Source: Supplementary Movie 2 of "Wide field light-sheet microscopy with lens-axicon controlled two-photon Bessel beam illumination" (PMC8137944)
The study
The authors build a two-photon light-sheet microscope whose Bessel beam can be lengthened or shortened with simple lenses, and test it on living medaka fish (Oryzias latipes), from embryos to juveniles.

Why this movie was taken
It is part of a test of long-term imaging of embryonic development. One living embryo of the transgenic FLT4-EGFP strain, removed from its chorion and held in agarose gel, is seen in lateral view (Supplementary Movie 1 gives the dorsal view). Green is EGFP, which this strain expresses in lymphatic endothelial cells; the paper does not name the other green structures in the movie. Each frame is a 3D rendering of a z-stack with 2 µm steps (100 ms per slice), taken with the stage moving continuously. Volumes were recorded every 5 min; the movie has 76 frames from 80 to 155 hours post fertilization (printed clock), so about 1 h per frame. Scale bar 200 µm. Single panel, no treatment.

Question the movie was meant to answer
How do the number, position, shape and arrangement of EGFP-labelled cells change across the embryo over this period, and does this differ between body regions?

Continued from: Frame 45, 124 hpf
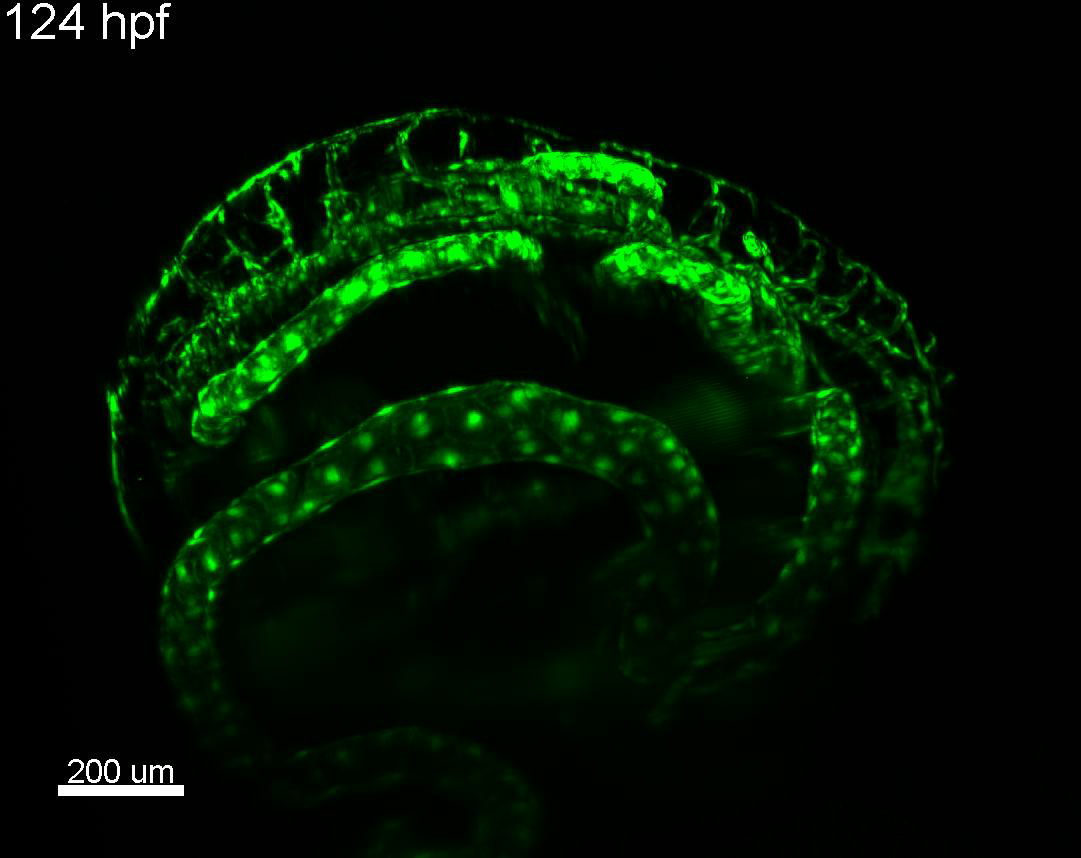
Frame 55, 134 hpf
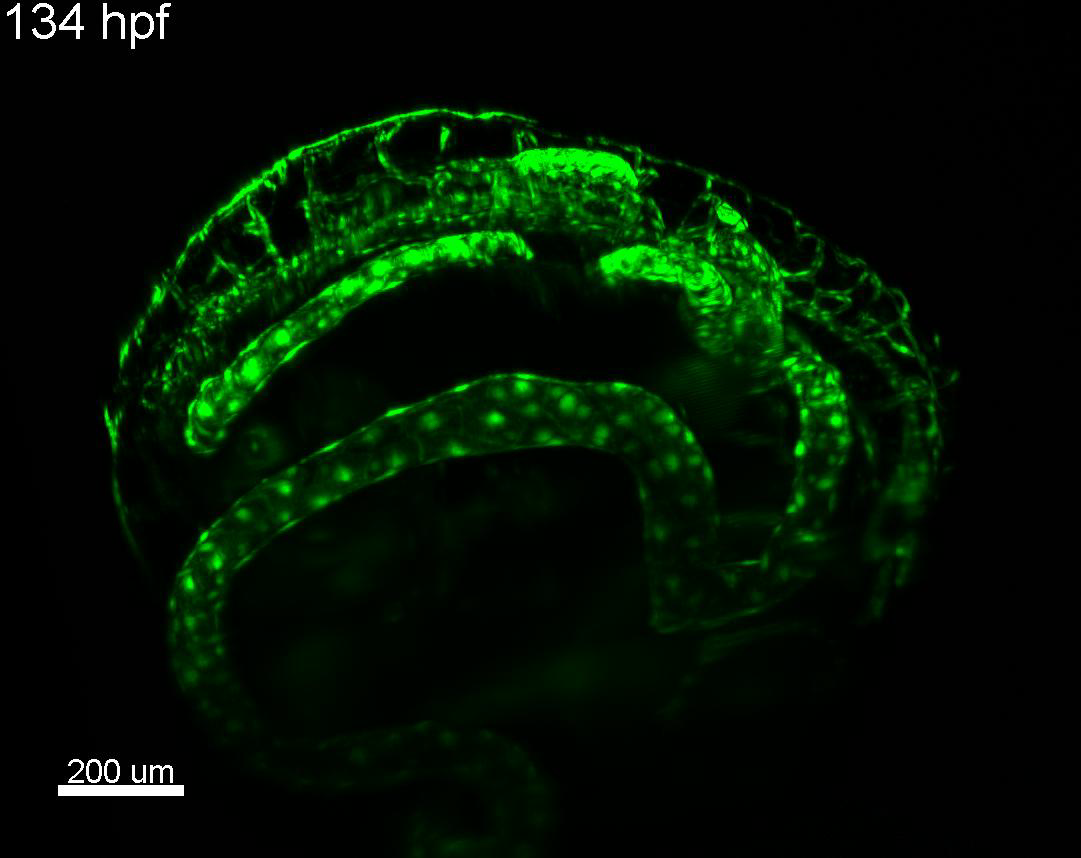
The yolk veins are resolving into one winding course while the dorsal network consolidates. The vitelline vein's tailward limb now turns through a U-bend with sharp walls and appears to meet the neighbouring tailward vessel. That vessel's upper end swings about 80 µm toward the labelled body tissue and now looks connected to it. This fits medaka's known vitello-caudal vein, which carries blood from the tail over the yolk to the heart. The bend could have remodelled, or simply rolled into clearer view.

The headward half of the dorsal vessel becomes a thick, strong line, about four times as bright as the thin tailward stretch. Its edge advances from around the C-shaped column to just short of the second bridge, one or two segments, although the tissue drifts the other way. The tips thus joined first as a thin thread, which is now being strengthened from head toward tail, probably by added endothelial cells or a widening tube. The C-shaped column persists, and the spindle beside it stays detached from the line above.

Mid-axis columns slide another 35–40 µm away from the tail while cells on the vitelline vein's upper arch drift about 30 µm tailward. This supports slow rolling of body against yolk. The ventral cord moves little but looks slimmer, perhaps from narrowing or a changed viewing angle.

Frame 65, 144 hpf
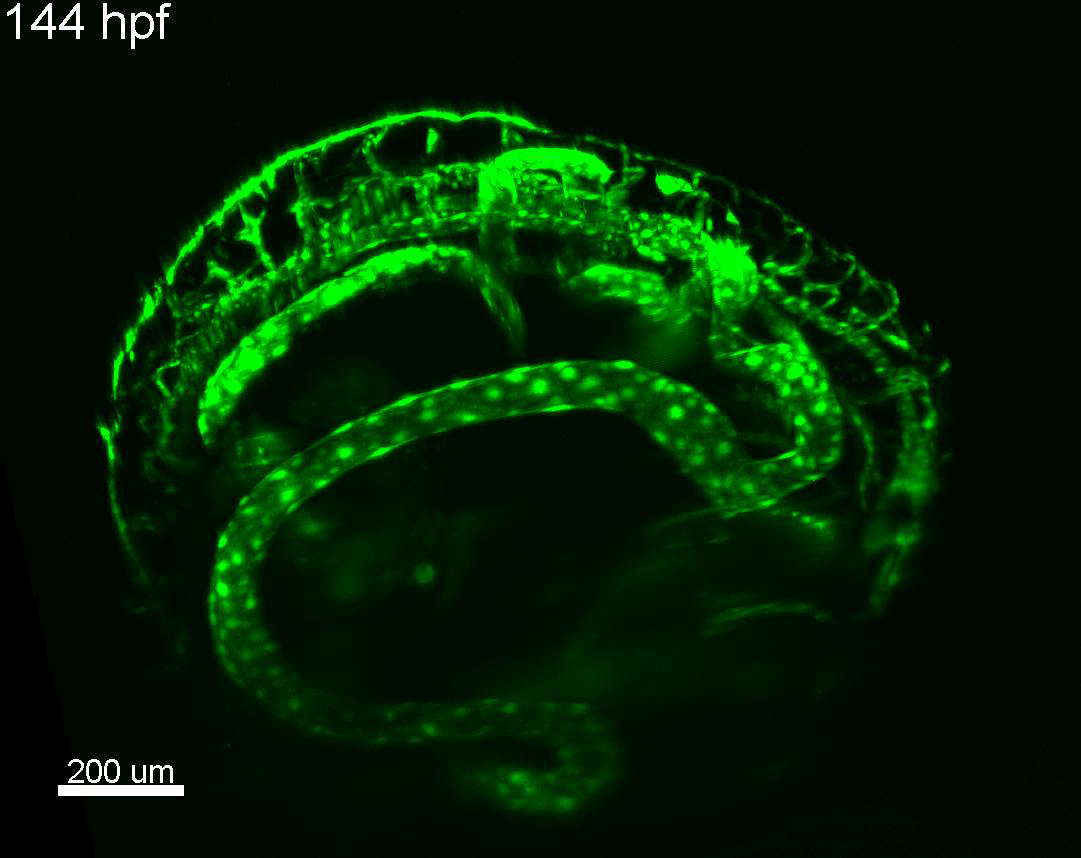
The vitelline vein is narrowing while the yolk begins to roll beneath the body. Its upper arch thins gradually from roughly 110 to 70 µm, with closer cell bodies and no obvious cell loss. The yolk vein on the far side also looks slimmer in the dorsal view, which makes real narrowing likely, from lower flow or a smaller yolk, although tilt of a flattened tube could add to it. The limb farthest from the tail moves inward about 60 µm. The U-bend rises slowly, then jumps about 100 µm after 142 hpf.

In that same step the tailward trunk cluster shifts and folds, while the dorsal vessel and far tailward network barely move. The dorsal view shows that this cluster is a loop of yolk vein beside the trunk, starting to slide under the body. Near-side vessels thus move together toward the trunk beneath a steady body wall, which fits rolling of the yolk rather than rapid vessel growth.

A faint strand below the ventral cord's rear end, present since about 105 hpf, becomes clearer and by 144 hpf curves toward the yolk in apparent continuity. The "rear end" of earlier notes was therefore probably not a true end: in the dorsal view the cord passes beneath the trunk toward a loop on the far side.

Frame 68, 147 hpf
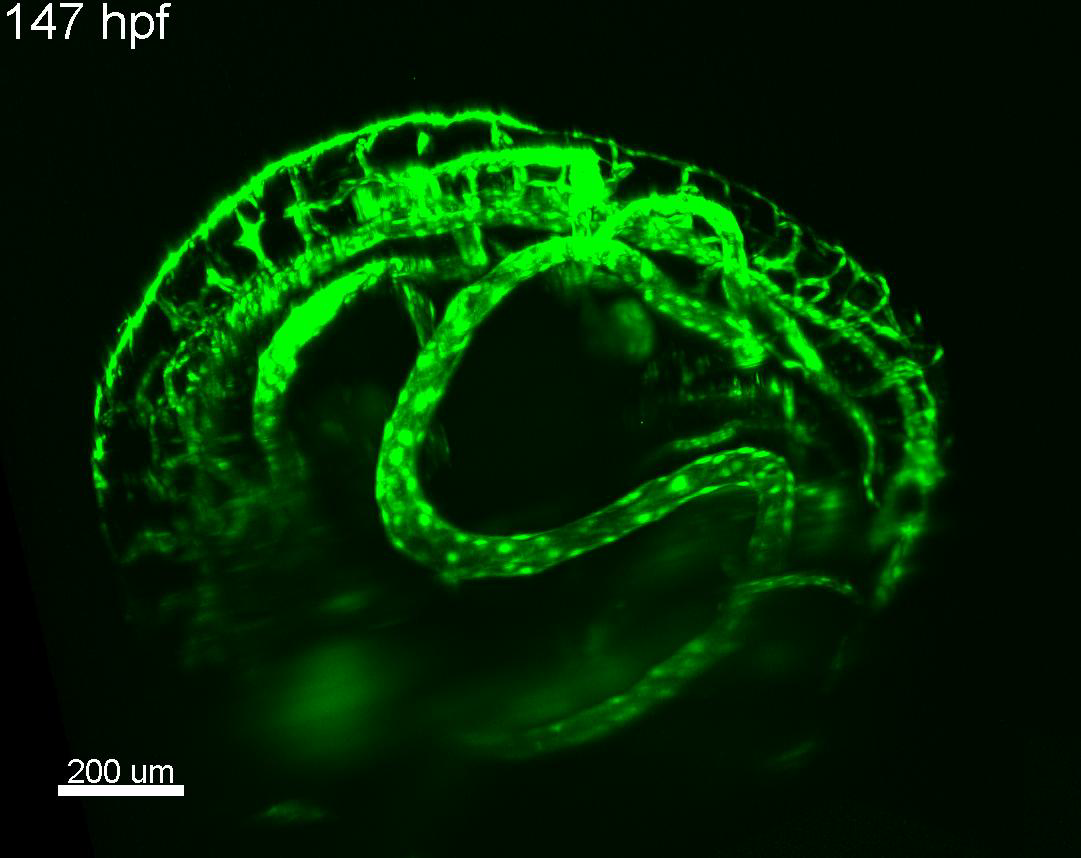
The yolk is rolling beneath the embryo and carries the vitelline vein rapidly toward and under the trunk. The vein's limb farthest from the tail sweeps about 250 µm inward, faster in the last hour, while its upper arch rises about 200 µm until it overlaps the labelled trunk tissue. The dorsal view separates the possible causes. As the near-side vessels approach and pass under the body, far-side structures move away from it, by about 200 µm from 144 to 146 hpf. Shrinkage alone should draw both sides inward, so a roll around the body's long axis explains this better. The tailward U-bend disappears from view by 145 hpf because that limb slides beneath the trunk.

Steps approaching 100 µm per hour, with only slight narrowing and retained endothelial cell bodies, also fit bulk transport better than vessel growth. Overlap with the trunk does not show a new connection.

The dorsal vessel and most columns hold their places, so the whole embryo has not simply shifted. The bright trunk clusters that slide and fold beneath them are other loops of yolk vein, passing to the far side. The ventral cord's two visible ends move toward each other, from roughly 500 to 320 µm apart, as its rear part moves under the body, so it need not have contracted.

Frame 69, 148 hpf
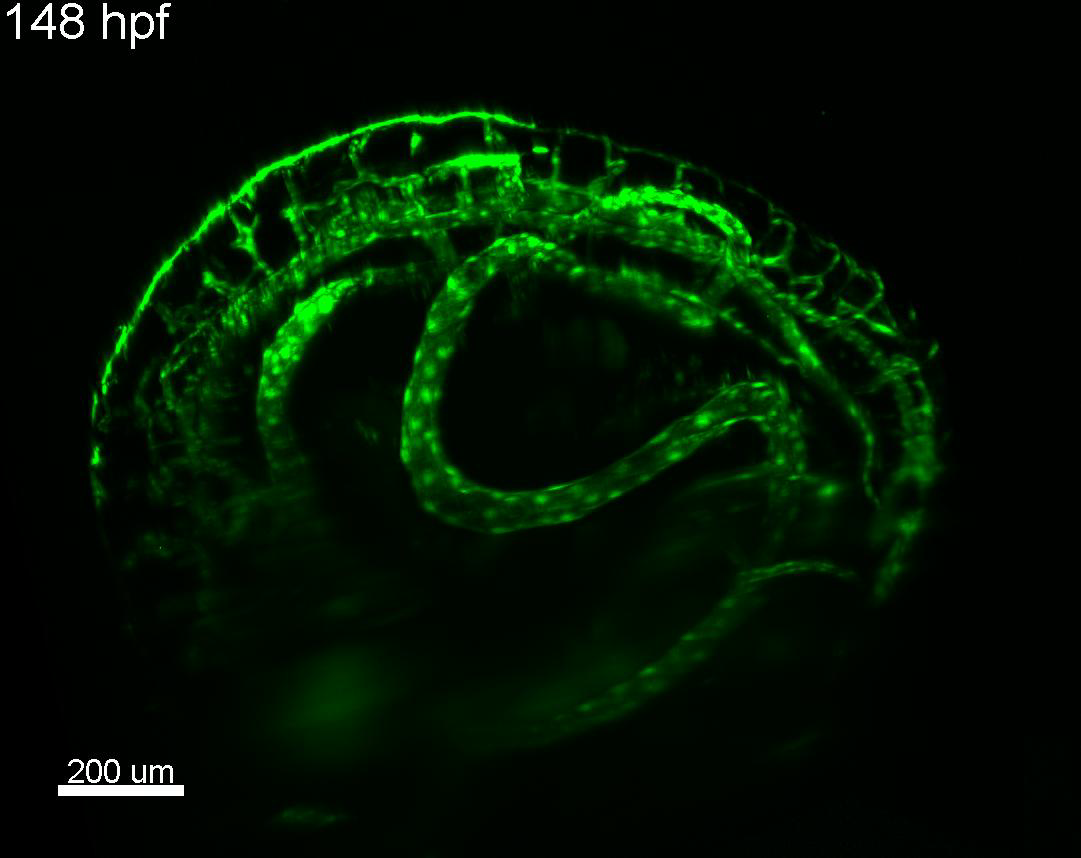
The yolk keeps rolling under the embryo, and the vitelline vein rises with it unevenly, so its loop is closing up. Its lower bend lifts about 75 µm and its tailward bend about 100 µm, while the limb farthest from the tail moves only 35–40 µm inward and the upper arch hardly rises, because that part now turns beneath the trunk. Endothelial cell bodies remain scattered along intact walls, so the tube is carried rather than rebuilt. It looks slightly slimmer (about 70 to 60 µm), though the dimmer volume may exaggerate this.

The arch now separates from the trunk tissue by a dark gap, which weakens any reading of the 147 hpf overlap as a junction. The neighbouring trunk loop, which also seemed to meet it, lies clear too and flattens; in the dorsal view it is a limb of yolk vein that has moved to the far side of the body. Dorsal vessel and columns stay put meanwhile. Yolk vessels are thus still sliding beneath a stable body-wall network. The ventral cord changes little beyond revealing separate cell bodies.

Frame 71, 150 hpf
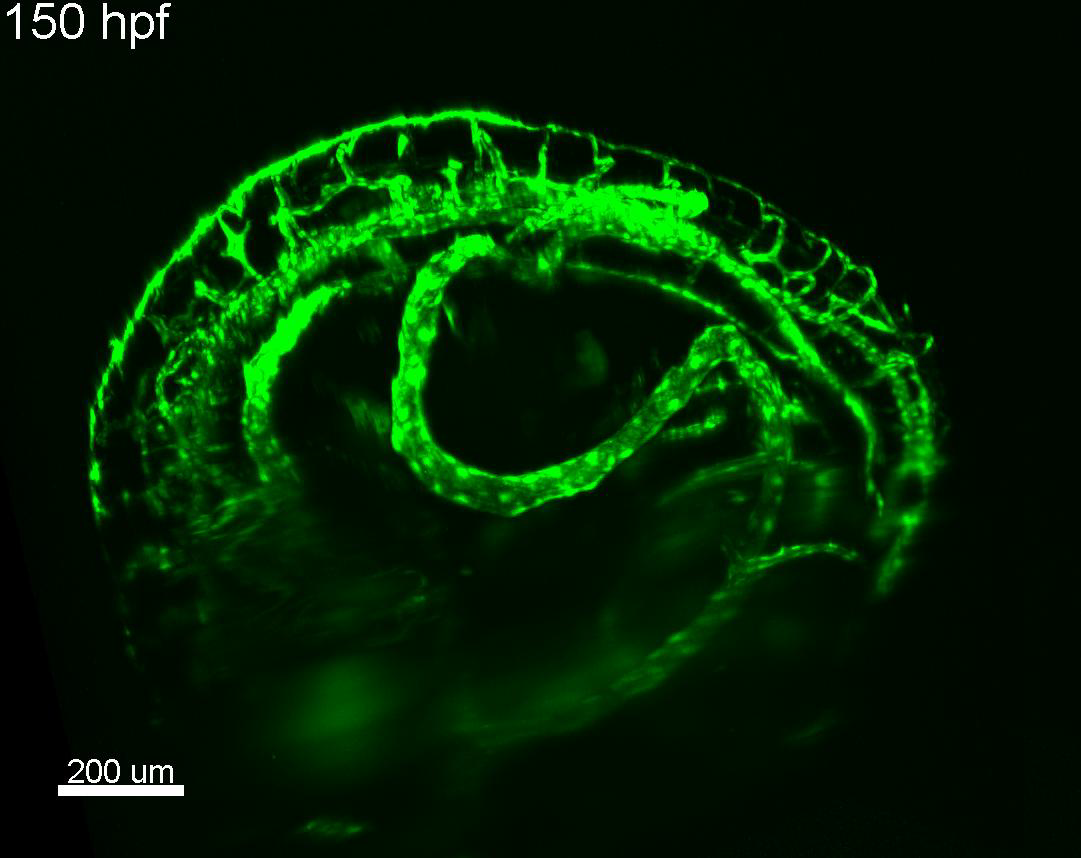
The vitelline vein is still being carried by the rolling yolk, mostly in the first hour. Its tailward bend rises about 85 µm into a sharper peak, roughly 70 µm of that by 149 hpf, while the lower bend lifts only about 25 µm. The limb farthest from the tail now drifts slightly outward, reversing its inward slide, so the roll is slowing or beginning to turn.

The vein's upper arch now ends bluntly in crowded endothelial cell bodies, and the limb that continued toward the tail disappears by 149 hpf. This is not regression: in the dorsal view the tube continues beneath the trunk and emerges on the far side, so the blunt end is where it turns into depth.

The flat bright band in the trunk breaks up in the same hour and the arched one straightens over a dense cluster. At this time the far-side yolk-vein loop swings out and away from the body in the dorsal view, so the band probably vanishes because the loop leaves the line of sight. Dorsal columns drift only 15–25 µm away from the tail and keep their spacing. A short cell-lined branch appears beneath the tailward bend, perhaps newly exposed. The brighter signal comes with a brighter background, so it does not show flt4 induction.

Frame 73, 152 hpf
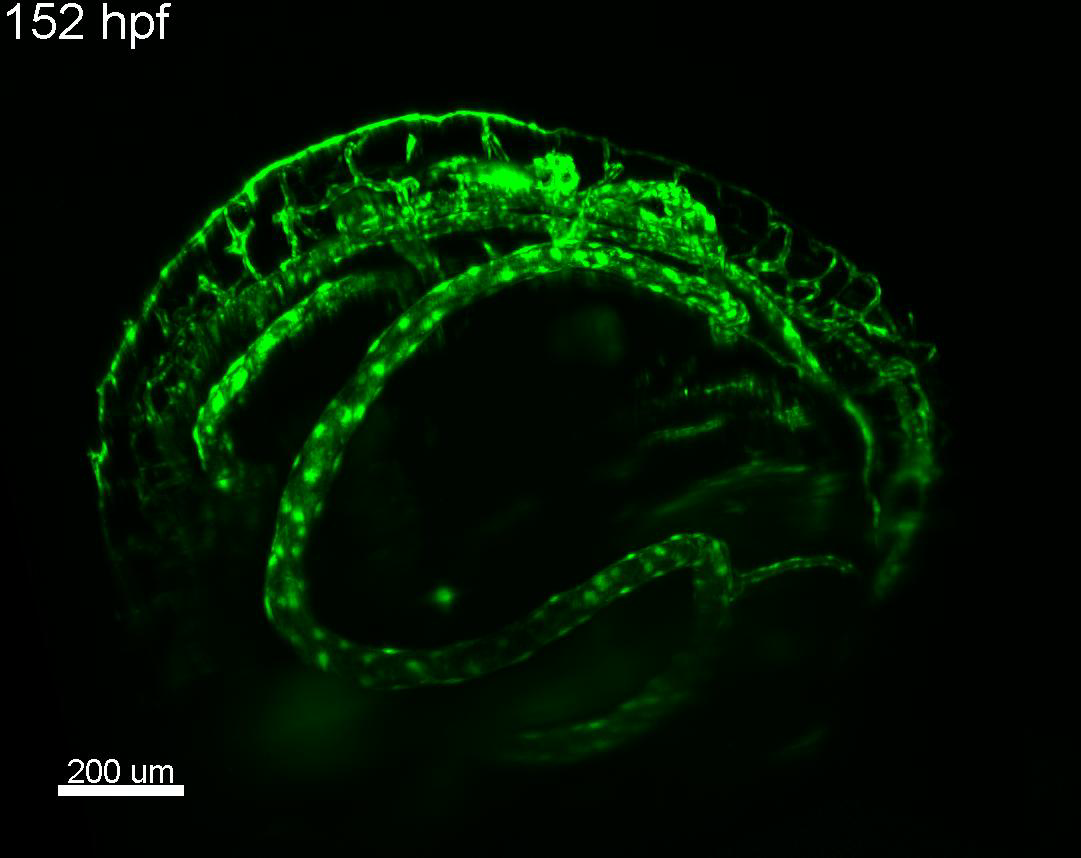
The vitelline vein swings back out over the yolk, reversing its recent closing-up. Its lower bend drops about 280 µm and its tailward bend about 330 µm, faster in the second hour, while the limb farthest from the tail moves about 200 µm outward. Endothelial cell bodies keep their scattered spacing, so the tube is being carried. In the dorsal view the far-side loops return toward the body at the same time, so the yolk is rolling back as a whole. A shrinking yolk would not reverse like this. The limb that vanished at 149 hpf reappears beneath the trunk, so it was hidden, not lost.

The slender side vessel near the tail barely moves while the vein's bend drops past it, so it does not hold the vein in place. The short "branch" noted at 150 hpf also stays behind, so it is separate from the bend.

The ventral cord re-lengthens to roughly 450 µm as more of it comes out from under the body, which argues against contraction. The ring-like and meshwork forms in the trunk are probably returning loops of yolk vein seen through the body, while dorsal columns drift back only about 10–20 µm. A strand now meets the vein's arch, but a junction is unproven.

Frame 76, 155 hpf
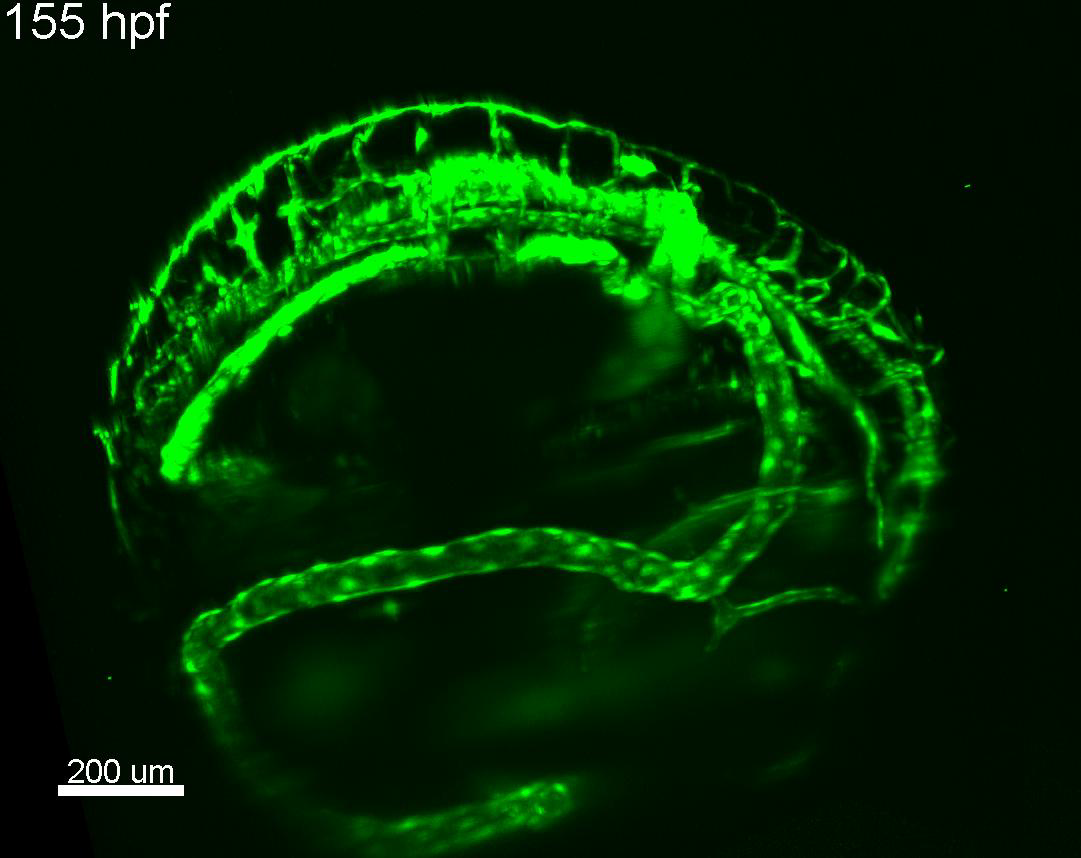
The vitelline vein keeps rolling out over the yolk, and its hidden tailward limb swings back into view. The upper arch drops about 50–70 µm in the first hour, then roughly 200 µm in each of the next two. A cell-lined limb now descends from the trunk to a sharp bend and continues across the yolk. This resembles the U-bend lost at 145 hpf, so that bend had moved out of sight rather than regressed. In the dorsal view the limb runs under the body near the tail base toward the vein on the other side, which strengthens the vitello-caudal vein reading without proving flow.

The slender vessel near the tail stays behind as a forked strand while the vein's former bend drops away, so the two are separate.

The ventral cord straightens to about 540 µm, and the bright trunk clusters change shape hourly as yolk-vein loops slide back beneath the body; the dorsal view again shows one loop on each side of it, much as before the roll. Dorsal columns move only about 10–20 µm. The movie thus ends with a joined, stable dorsal network above a mobile yolk vein whose endothelial cells remain scattered.

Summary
The flt4 reporter marks an endothelial network in two settings: a dorsal body-wall network that assembles, and wide yolk veins that are mostly carried along. At 80–92 hpf, separate sprouts rise dorsally along the body. From about 95 hpf their tips join. By 107 hpf bridges form at several places, and by 124–134 hpf a thin, nearly continuous longitudinal vessel links most columns. Its headward half then becomes a thick line whose edge moves tailward (124–155 hpf). At least one column does the opposite, withdrawing from the dorsal vessel at about 118–124 hpf. Lumens and flow were not shown.

The probable vitelline vein keeps scattered cell bodies throughout, as expected of a thin endothelium around a wide lumen. It widens from roughly 95 to 120 µm by 120 hpf, then narrows to about 65–70 µm from 144 hpf. After 142 hpf it swings toward the trunk, then back out from 150 hpf. The dorsal view of the same embryo (Supplementary Movie 1) shows far-side vessels moving away as near-side ones pass under the body, and then the reverse. The yolk therefore rolls beneath a nearly still body wall. The ventral cord and bright trunk clusters prove to be further loops of yolk vein.

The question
The movie answers this partly. Arrangement and position clearly differ by region. Dorsal cells change from isolated sprouts (80, 96 hpf) to a joined network (124–155 hpf), completed first at the headward end. Yolk-vein cells stay scattered in tubes that narrow late and move (124, 147, 155 hpf).

Cell number is not answered: cords saturate and vessels rotate out of view. A close pair in the vein at 94–97 hpf was two cells already separate by 87 hpf; one other body that splits in two at 99 hpf may be a division. Shape is resolved mainly for vessels, since EGFP does not outline most single cells. Brightness varies with the background, and lymphatic identity cannot be read from EGFP alone. One embryo gives no measure of variability.

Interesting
1. The dorsal vessel closes by scattered local joins (95–124 hpf) but thickens from head toward tail (124–155 hpf). Joining may follow local cues and thickening a graded one, such as flow or maturation. The pattern is fairly certain, the cause is not. Combining flt4 with arterial and venous reporters, injected tracer and VEGF-C/Flt4 inhibition would test vessel identity, perfusion and signal dependence.

2. One column loses its link to the dorsal vessel as its neighbour keeps one (118–124 hpf). It may be pruned because it carries no flow. The withdrawal is visible in both views, the reason is a guess. Imaging blood cells in both columns, with and without flow, would test it.

3. The yolk rolls several hundred micrometres and back after 142 hpf, beneath a nearly still body wall. Muscle, gut or yolk-surface contractions could drive it. The movement is clear, the driver is a guess. Faster imaging with and without muscle paralysis, with yolk and gut labelled, would test it. The vein narrows over the same late period; nuclear-labelled endothelium and flow imaging would show whether its wall contracts.

